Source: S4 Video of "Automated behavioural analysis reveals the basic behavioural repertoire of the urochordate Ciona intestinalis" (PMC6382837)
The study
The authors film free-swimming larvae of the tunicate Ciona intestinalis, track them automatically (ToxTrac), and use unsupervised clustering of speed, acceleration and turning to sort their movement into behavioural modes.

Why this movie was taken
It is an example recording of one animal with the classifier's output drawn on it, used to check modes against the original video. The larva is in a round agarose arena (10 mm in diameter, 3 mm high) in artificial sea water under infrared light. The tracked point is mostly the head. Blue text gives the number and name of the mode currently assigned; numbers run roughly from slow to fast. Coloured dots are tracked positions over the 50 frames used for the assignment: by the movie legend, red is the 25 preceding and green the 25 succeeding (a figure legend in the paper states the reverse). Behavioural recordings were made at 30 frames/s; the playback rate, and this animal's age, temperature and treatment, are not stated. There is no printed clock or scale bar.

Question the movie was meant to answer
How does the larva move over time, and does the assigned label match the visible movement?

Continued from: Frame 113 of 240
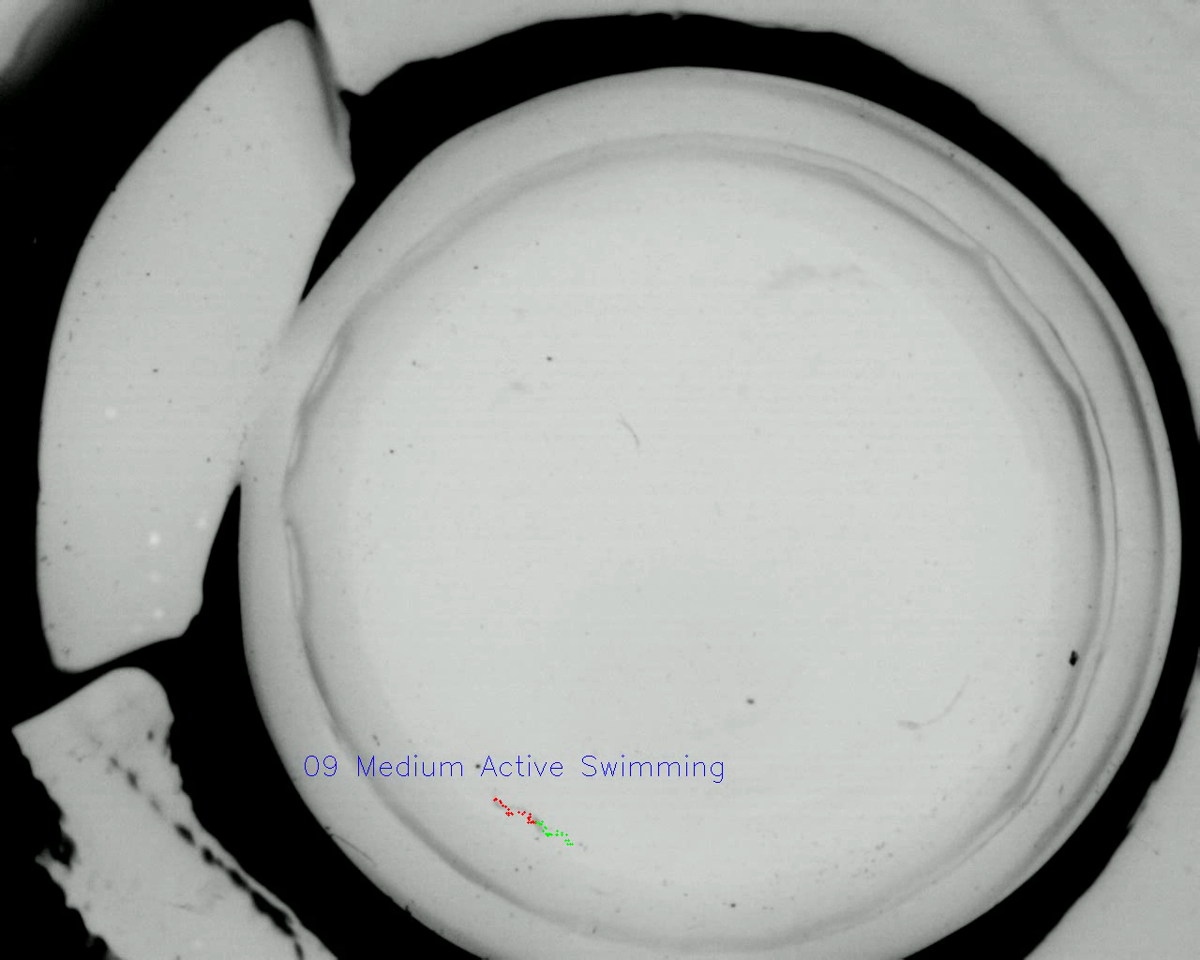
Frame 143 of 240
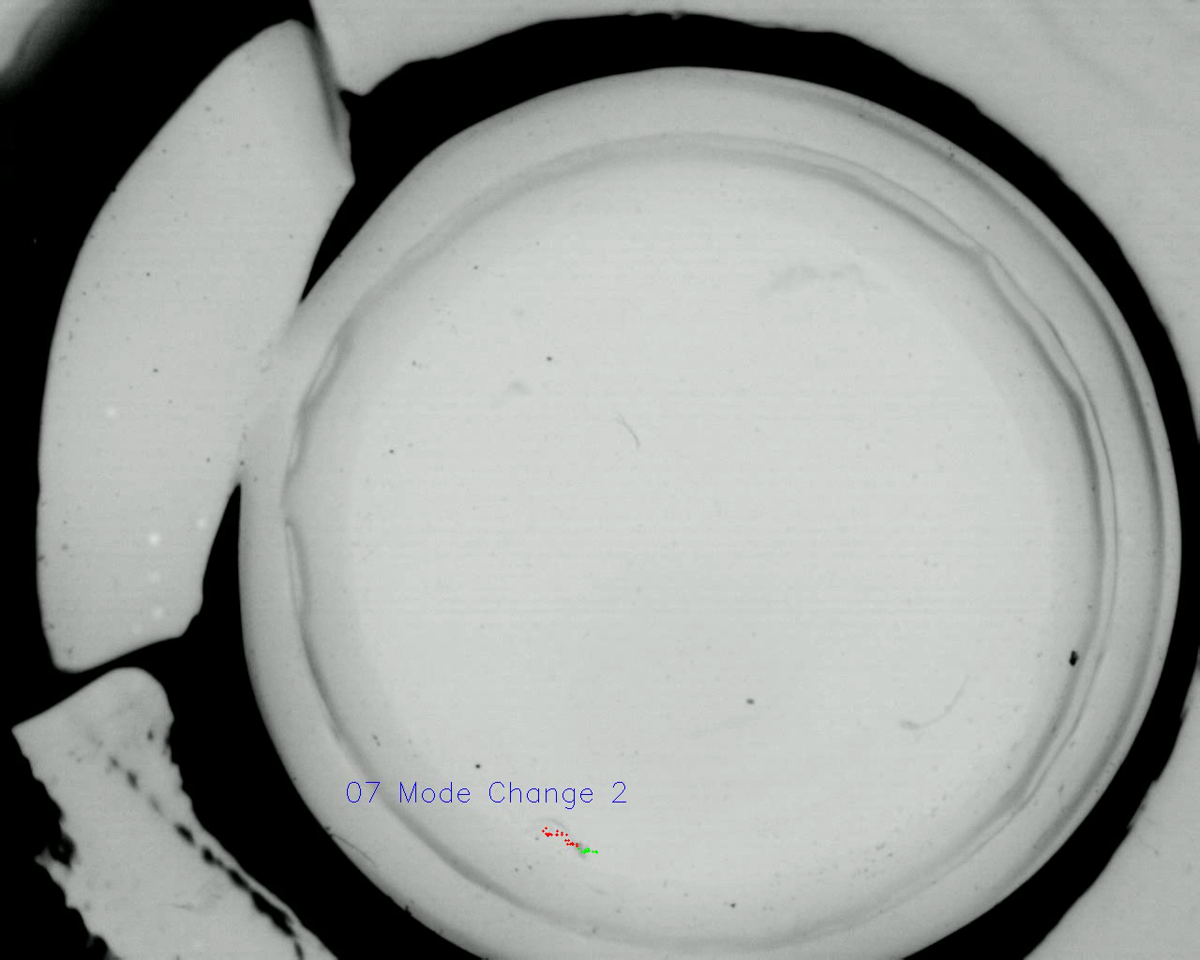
The larva is still swimming, but it appears to be approaching a lasting change in pace. Its head gains about 0.6 mm overall, or roughly 0.6 mm/s if these are consecutive 30 frames/s samples, in uneven pulses: a brief lull, a faster stretch near 0.9 mm/s, then a slower final third near 0.5 mm/s. The faint tail bows toward the arena centre several times and lies on the wall side in between, so bending, and probably alternating muscle drive, has not stopped or obviously weakened.

During the last third the label switches to "Mode Change 2". Unlike the earlier clusters, the whole upcoming path is now short, about 0.2 mm against nearly 0.6 mm when this interval began. Either the larva will slow to roughly a third of its pace, or it will swim on briefly and then stop; the span alone cannot say which. Falling motor-neuron drive would explain this, but so could less effective strokes or a climb or dive. The label fits a transition, although it relies partly on future positions, so it need not mark the instant the circuit changes.

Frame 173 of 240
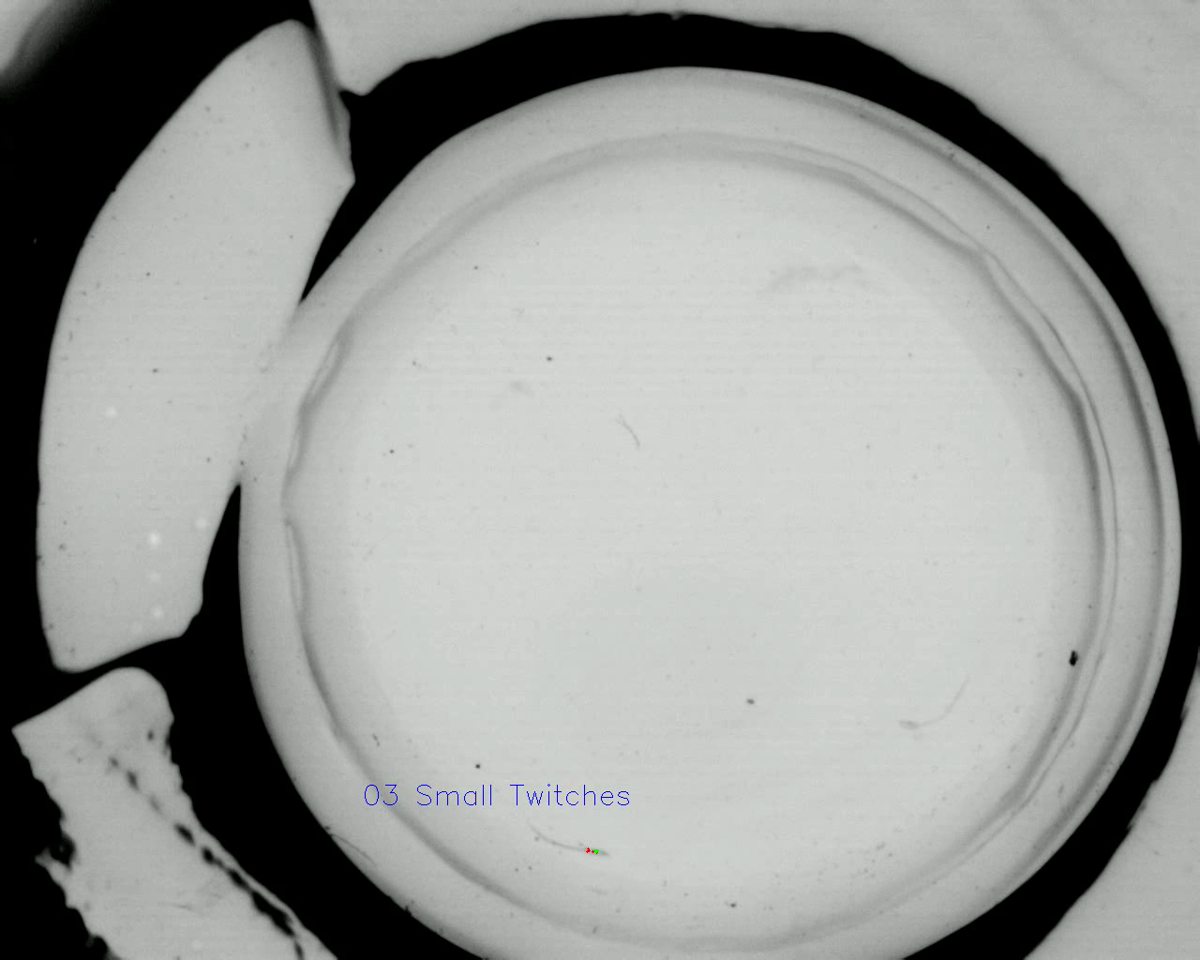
The larva stops travelling, and its tail motor circuit has probably dropped from rhythmic output to little or no drive. The head gains only about 0.2 mm, all in the first third and at the earlier pace of roughly 0.65 mm/s, then stays in place. The faint tail is still bending in that first third and becomes still within a sample or two of the head's stop, so the bout ends abruptly rather than by slow fading. At this size, water drag should halt coasting almost at once, which fits. The tail, a smear during swimming, now stands out as a thin line about 0.9 mm long that hardly changes shape, as expected if the muscle bands are no longer driven in turn and the notochord keeps the tail extended. It is curved toward the arena centre, turning by about 45 degrees from base to tip, so slight one-sided tone or an elastic set of the tail is possible. Because its full length is visible, a steep climb or dive is now less likely. A spontaneous end to a swimming bout is plausible, as such bouts come and go without stimulus in other recordings (PMC6499539); fatigue or papilla attachment cannot be excluded.

The label steps through "Slow Active Swimming" and "Large Twitches" to "Small Twitches", lagging the halt as earlier swimming leaves the 50-frame window. The small displacement fits, but no twitch is visible.

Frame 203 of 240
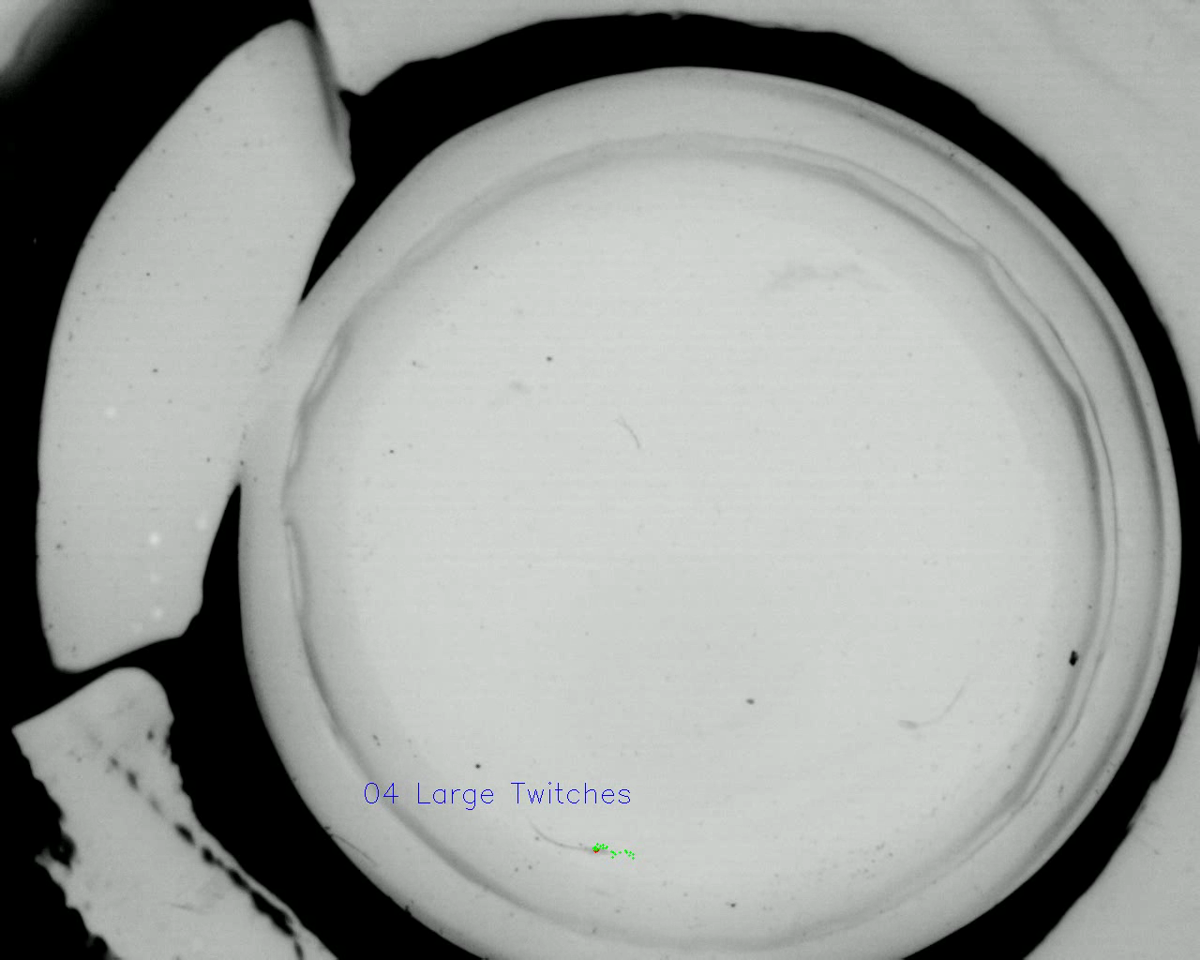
The larva rests through this interval, with its tail motor circuit probably silent or too weakly active to bend the tail. Its head stays within tracking jitter for about another second, if these are consecutive 30 frames/s samples, and the thin, gently curved tail keeps its shape and direction. The lack of drift suggests still water around it, and it may be resting on the arena floor, although depth cannot be seen.

The label falls from "Small Twitches" to "Inactive 2" and "Inactive 1", which fits the motionless body, then climbs back to "Large Twitches" with no visible twitch. The label now runs ahead of the animal because its window includes upcoming positions: these first scatter around the head, then extend about 0.4 mm forward. Swimming should therefore resume soon, which would favour a pause between bouts over firm papilla attachment or lasting fatigue. A spontaneous return of motor drive is plausible; no stimulus is evident.

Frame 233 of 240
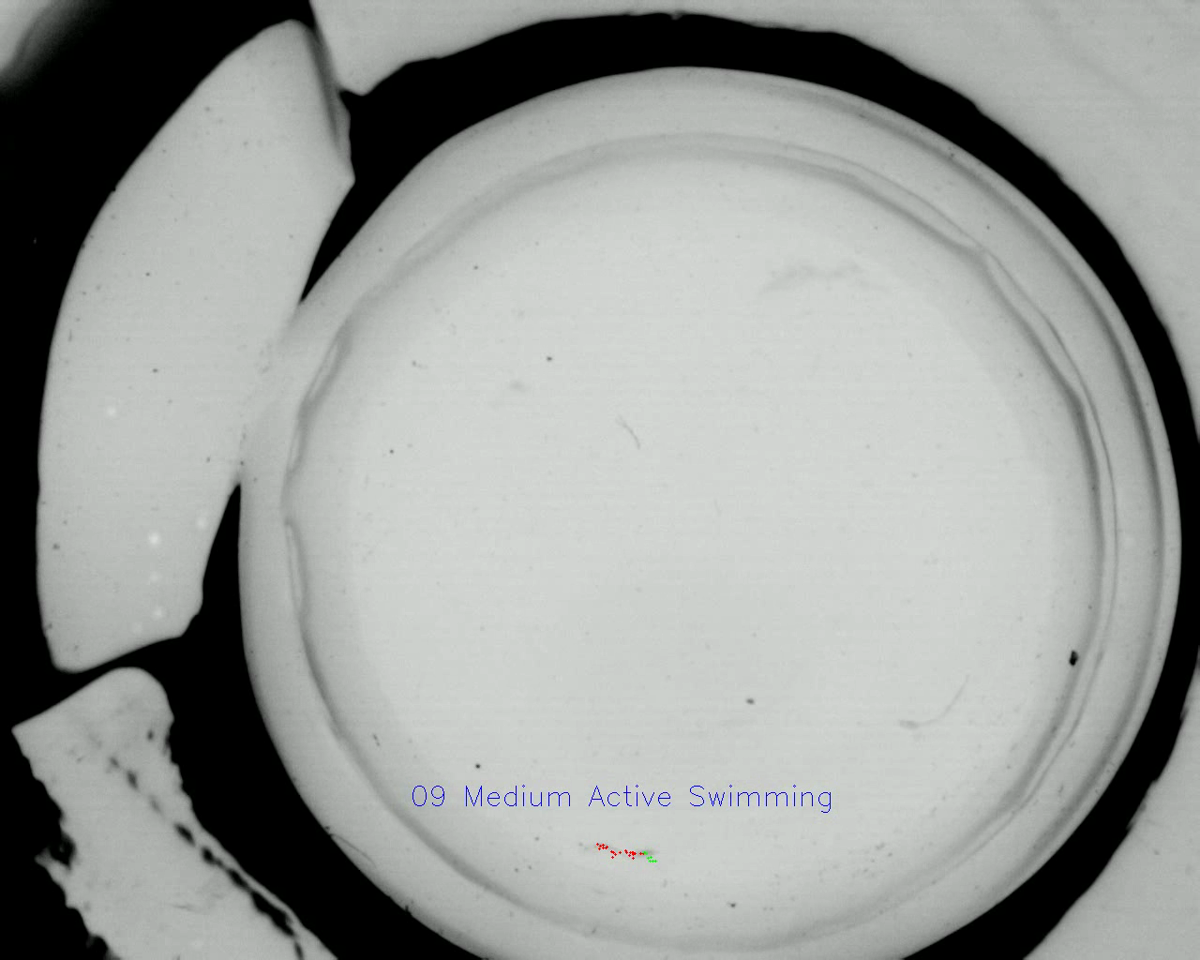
The larva resumes swimming, so its tail motor circuit has probably switched from rest back to rhythmic output. The tail moves first, leaving its resting curve one sample into the interval. For about the next third of a second it bows strongly on the wall side while the trunk swings toward the arena centre, carrying the head sideways by a little under 0.1 mm with almost no forward gain. The tail then flips to the other side, the trunk swings back toward the wall, and forward travel begins. The first contractions therefore turn the body rather than push it, perhaps because a slow, one-sided bend yields little thrust, or because the larva is reorienting or lifting off the floor. The head then gains about 0.5 mm along the wall, near 0.75 mm/s if these are consecutive 30 frames/s samples, with the tail again a smear seen on both sides. Return to the earlier pace argues against firm papilla attachment or lasting fatigue; what triggered it is not shown.

"Slow Active Swimming" appears as the tail starts to move, before forward travel, followed by "Mode Change 2", then "Medium Active Swimming", which now fits. The shortened upcoming path could mean another slowdown, but the recording is nearly over, so missing future positions are also likely.

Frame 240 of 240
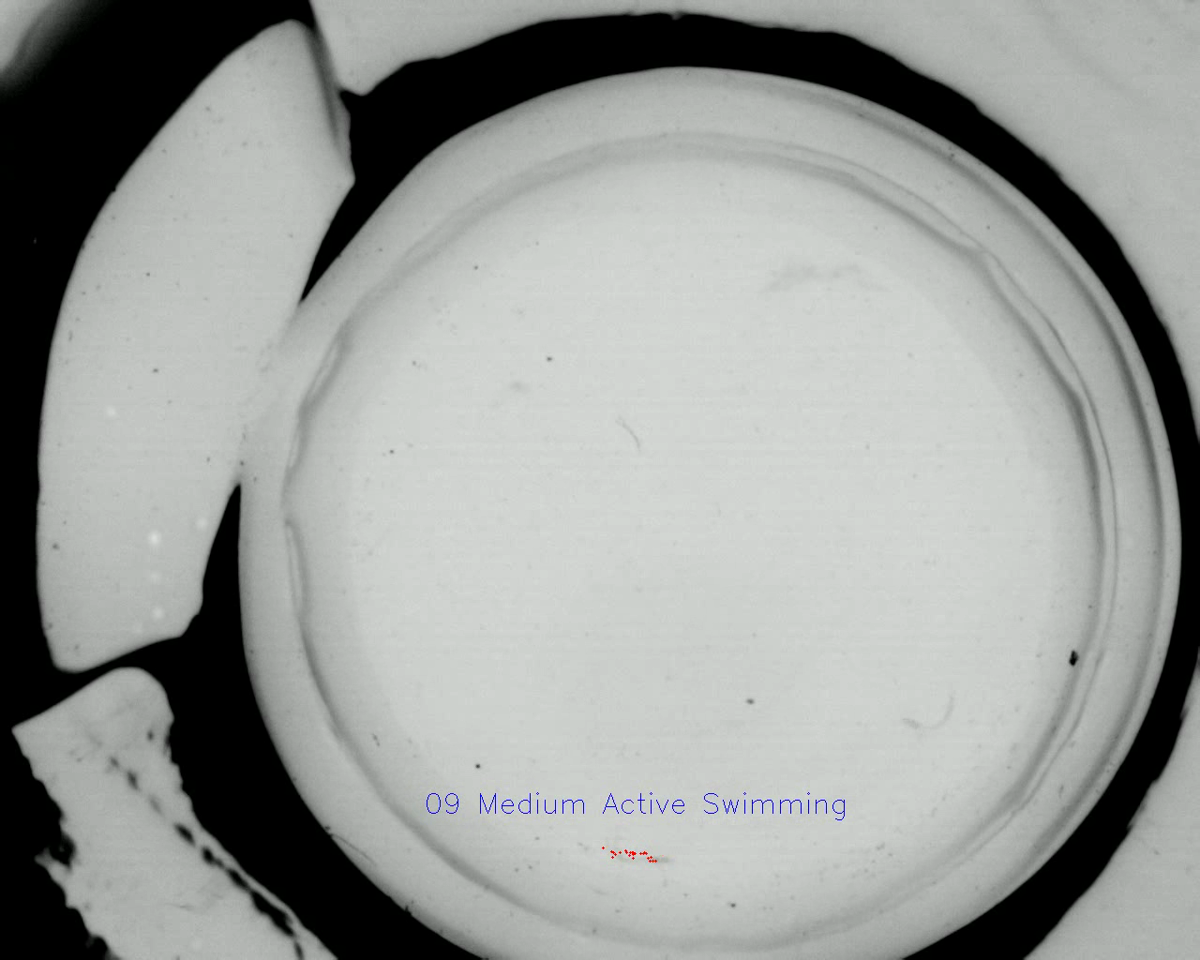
The larva is still swimming as the recording ends, so its tail motor circuit has probably settled back into rhythmic output after the rest. The head gains about 0.2 mm, or roughly 0.8 mm/s if these are consecutive 30 frames/s samples, close to the pace before the pause. It moves ahead and slightly wallward at first, then alternates small advances with slight backward shifts, as head yaw or tracking jitter would produce. From early on until just before the end a faint arc, probably the tail, bows toward the arena centre while the trunk points wallward, consistent with active bending.

The upcoming positions run out while the animal keeps moving, supporting missing data over another slowdown. "Medium Active Swimming" fits, though it now rests mostly on past positions.

Overall, one larva swims, rests for about 1.7 s and swims again, probably by gating the same motor circuit off and on. The labels match sustained states well but blur the transitions, calling twitches where none is visible.

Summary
A Ciona larva swims by bending its tail: motor neurons drive muscle bands on either side of a stiff notochord, and other work indicates that glycinergic inhibition keeps the two sides alternating (PMC2822779). At an assumed 30 frames/s, this 240-frame movie lasts about 8 s. For the first 5 s the larva swam alongside the wall at roughly 0.5–0.8 mm/s on average, with brief lulls (one near 0.25 mm/s, frames 31–39) and one turn away from the wall at about 3–3.5 s (frames 92–106). The faint tail appeared on both sides of the body, consistent with alternating contraction, and the head tended to swing opposite to it. The larva kept near 0.65 mm/s until about 5.1 s, when head and tail stopped almost together (frames 152–154). It rested for about 1.7 s with its tail extended, curved and nearly unchanging, so motor drive was probably low or absent. The tail moved again from frame 204, turning the body for about a third of a second before the head travelled; swimming near 0.75 mm/s followed until the end. The pattern suggests one circuit being gated off and on, but neither neural activity nor a trigger was recorded.

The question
The movie answers it partly. The larva swam, paused and swam again, and the labels match the sustained states: "Medium Active Swimming" during steady travel (frames 1–133 and 222–240) and "Inactive" labels in the middle of the rest (frames 175–188). Transitions match poorly. "Mode Change 2" began while the larva was still swimming (frame 134), and "Slow Active Swimming", then "Large Twitches" and "Small Twitches", persisted after the head had stopped (to frame 174). The twitch labels returned while the body was still (frames 189–203), with no tail movement like that of the twitching larvae in the companion recordings. A window combining past and upcoming positions explains this blurring; at frame 240 no upcoming positions remain. Head tracking, unresolved tail beats and one animal prevent a test of overall accuracy.

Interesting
1. Tail movement preceded head travel at restart (frames 204–217). The tail bowed on one side while the trunk swung the other way, then both reversed and travel began. The larva may begin with slow one-sided contractions, reorient, or lift off the floor before producing useful thrust. I am confident of the order, not the cause. Side-view, high-speed filming of many restarts, with muscle calcium imaging, would separate these.

2. Forward progress came in pulses within one label. Several backward slips of the head fell on samples where the tail bowed widely toward the arena centre (frames 25, 47, 55, 66, 80, 109 and 137), which suggests recoil during strong strokes. The tail's side also tended to swing back and forth about every 11 samples (near 3 Hz). Published tail flexions run at 10–40 Hz (PMC8688927), so this slow swing may be faster beating sampled too sparsely, or body roll. A shift of the tracked point along the bent body, and the speck in frames 61–74, are further alternatives. Confidence is low to moderate. Filming at several hundred frames/s in three dimensions could link tail strokes to head speed.

3. The larva's course curved alongside the wall throughout (frames 1, 46, 77, 113 and 240), at roughly 0.8–1 mm from it. This could reflect a left-right motor bias, flow near the wall, or mechanical sensing. The curve is clear, but one animal cannot establish wall following. Testing many larvae in larger and differently shaped arenas, then disrupting candidate sensory neurons, would distinguish these.

